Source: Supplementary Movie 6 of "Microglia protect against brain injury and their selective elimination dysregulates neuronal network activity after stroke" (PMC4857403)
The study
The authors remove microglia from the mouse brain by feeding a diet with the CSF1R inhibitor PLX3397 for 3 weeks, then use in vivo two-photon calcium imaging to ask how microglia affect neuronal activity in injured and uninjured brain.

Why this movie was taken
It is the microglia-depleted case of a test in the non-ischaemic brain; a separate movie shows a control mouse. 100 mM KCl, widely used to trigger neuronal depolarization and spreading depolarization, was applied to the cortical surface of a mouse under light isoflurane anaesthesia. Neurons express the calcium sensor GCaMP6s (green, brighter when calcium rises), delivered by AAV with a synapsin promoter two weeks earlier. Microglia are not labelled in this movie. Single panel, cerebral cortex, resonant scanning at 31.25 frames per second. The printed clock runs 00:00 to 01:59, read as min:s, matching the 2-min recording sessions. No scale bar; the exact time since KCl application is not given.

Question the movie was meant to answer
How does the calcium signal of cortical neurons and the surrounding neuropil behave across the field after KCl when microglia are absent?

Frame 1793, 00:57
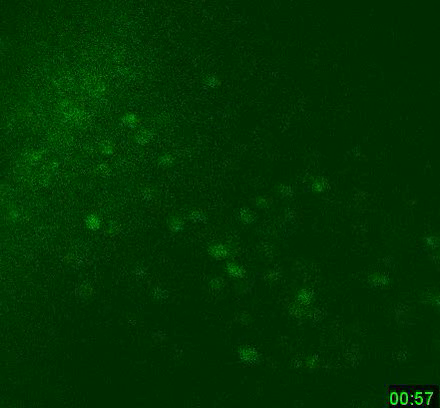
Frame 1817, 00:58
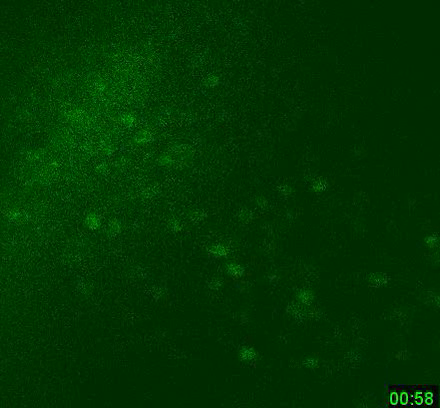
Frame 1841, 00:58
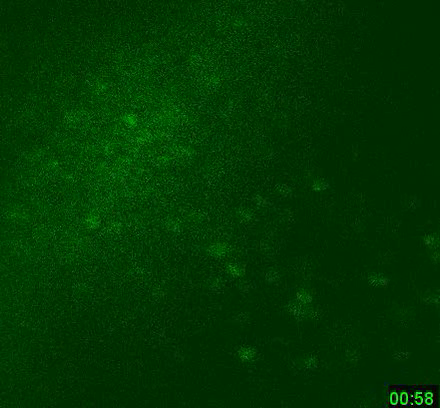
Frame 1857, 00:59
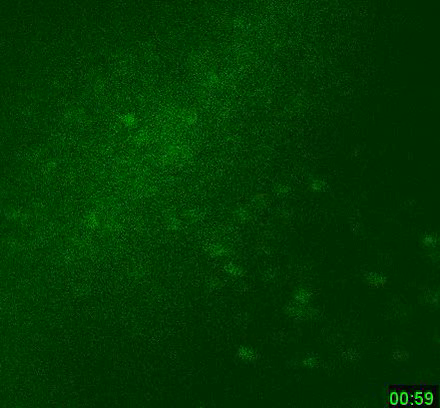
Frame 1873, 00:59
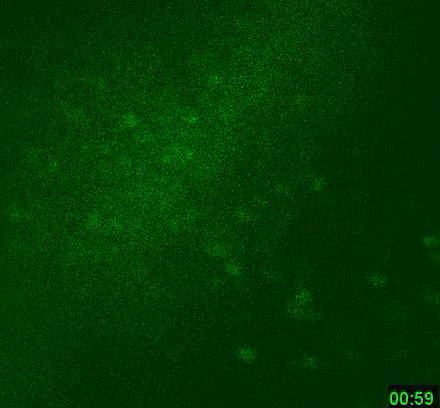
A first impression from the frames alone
The wave changes from a brief, sharp crest to a long, low plateau along its path. The band is narrow and bright in the upper left at 00:58, broad and soft by 01:02-01:04, and the lower right stays hazy at 01:24-01:35 when the upper left is dark. The notes measured a half-height width growing from about 5 s to about 25 s. Recovery therefore does not simply replay arrival with a fixed delay, as it would if every patch had the same time course. Possible causes (inference) are differences in calcium load, pump or oxygen supply, astrocytic clearance, or imaging depth relative to layers. A change this large within one field is not explained by the background.

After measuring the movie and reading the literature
In one wave, later-reached brain recovers more slowly
In one calcium wave in one mouse without microglia, the places reached last had a weaker initial flash and stayed bright about five seconds longer; slower recovery downstream also appeared in one control mouse but not in a wave after a stroke, and its cause is untested.

Two tests that matter most could not be run or came out against generality. No wave enters this field from another side, so a fixed tissue map and an effect of propagation cannot be separated. And the pattern does not hold in the ischaemic wave of the same paper.

What is seen comes from one wave in one mouse fed PLX3397. A spreading depolarization, a slow wave of near-complete neuronal depolarization, crosses the field from upper left as a nearly plane calcium front at 58 px/s. Almost every block (425 and 427 of 428) shows two parts, a crest of a few seconds and a shoulder of 20-30 s. In the last-reached fifth the crest stands 4.8 rather than 10.6 grey levels above the shoulder, and the shoulder takes 28.2 rather than 22.9 s to halve; 91 of 92 late blocks exceed the early median. Movie data rebuilt from a single waveform do not show the shape gradient, though they give a small duration trend; drift correction leaves the gradient in place. Saturation and repeated frames are excluded.

The first reader's fivefold widening is mostly a threshold effect: once the shoulder exceeds half the crest, half-height width leaps. Return to 10% of peak takes 29 s early and 38 s late. The tissue upstream also has a long shoulder. Total peak height barely follows arrival, crest height first rises and then falls along the path, and local recovery speed is irregular.

The cause is untested. Most of the gradient lies along the path, but not all: the lower-left margin, reached early, already looks like the far right. Axial movement cannot be excluded from one plane, and pumps, oxygen, vessels and astrocytes were not observed.

In the control KCl mouse, duration also lengthens downstream in unsaturated blocks at three thresholds, so missing microglia are not required; with saturated blocks included the early part of the decay shows no trend. In the ischaemic wave late blocks recover no more slowly (12 of 125 above the early median). The crest change is opposite in both movies.

The paper plots ten neurons from this event, with crests and shoulder visible, but no map. The nearest paper opened, PMC11782206, reports calcium waves of about 32 s and recovery that varies between cortical regions. What remains new is a half-millimetre description of one wave. In ten searches, a limited check, I found no such map.

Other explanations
1) Fixed tissue or optical gradient (expression, tilt, dim margins), about 35%, overlapping the best explanation. For: within one isochrone ratio runs 0.48-0.71 as peak goes 29 to 11; pre-wave autocorrelation width tends larger lower right, confounded by noise. Against: at matched peak (16-20) FWHM 11.9, 15.2, 21.6 s and duration 21.7, 24.4, 28.0 s with arrival; along-path weight exceeds across-path. Decisive test (reversed wave) unavailable. 2) Wave itself changes as it travels, about 30%. For: matched-peak result; rise time longer downstream, rho 0.50. Against: duration falls, if anything, with arrival in the ischaemic wave (12 of 125 late blocks above the early median at 75%; slope -2.1 to 0.98); off-axis pattern. 3) Axial motion or focus, about 15%. For: registered similarity to baseline falls to 0.67. Against: it would have to cut late crests and spare shoulders; lateral drift is excluded, axial is not testable in one plane. 4) Saturation or repeated frames: rejected, p99 is 97 of 255, no duplicates. Bleaching or a global fade: would shorten late shoulders, not lengthen them. 5) Microglial absence as the cause: not supported for the lag (a control shows it); for the crest loss untestable with one depleted wave; under 10%.

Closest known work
Nearest: PMC11782206, opened in passages: injury-evoked SD with GCaMP6s; FWHM 31.8 +/- 7.3 s in neurons, wave amplitude unchanged with distance over millimetres, recovery variable between cortical regions. Same: tens-of-seconds SD calcium wave with regional recovery. Left as new: only a within-field map, about half a millimetre, separating crest from shoulder, in one wave; their two-photon wave saturated. PMC8047013, opened: KCl SD with cortex-wide GCaMP7, first waves 4.2-4.5 mm/min and about 49-51 s, second about 35-37 s; no within-field duration map in the passages read. PMC7393358, opened: KCl waves vary in direction; not decay. PMC10676372, opened: SDs stop at different depths, which changes neuronal response; electrophysiology, rats. PMC9259539, opened: microglia and SD review citing the source. PMC6240030, opened: speed between two electrodes. PMC4857403, opened: source.

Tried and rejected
Single-waveform null: does not reproduce the FWHM or ratio gradient, reproduces a small part of the duration trend. Lateral drift correction: gradient survives. Matched-peak and isochrone comparisons: mixed, given above. Lower thresholds: effect shrinks from fourfold to 1.3-fold. Soma-masked path profile: same trend. Pre-wave kinetics as a fixed-gradient test: inconclusive. Generality: failed in the ischaemic movie for duration and in both other waves for the crest; the ischaemic record ends before full recovery, so 41 of 615 blocks lack a 75% time and 171 a 50% time. My earlier reading that recovery lag is common to waves with and without microglia is narrowed to two KCl movies. The clock corner was left out of checks (main movie) and 37.

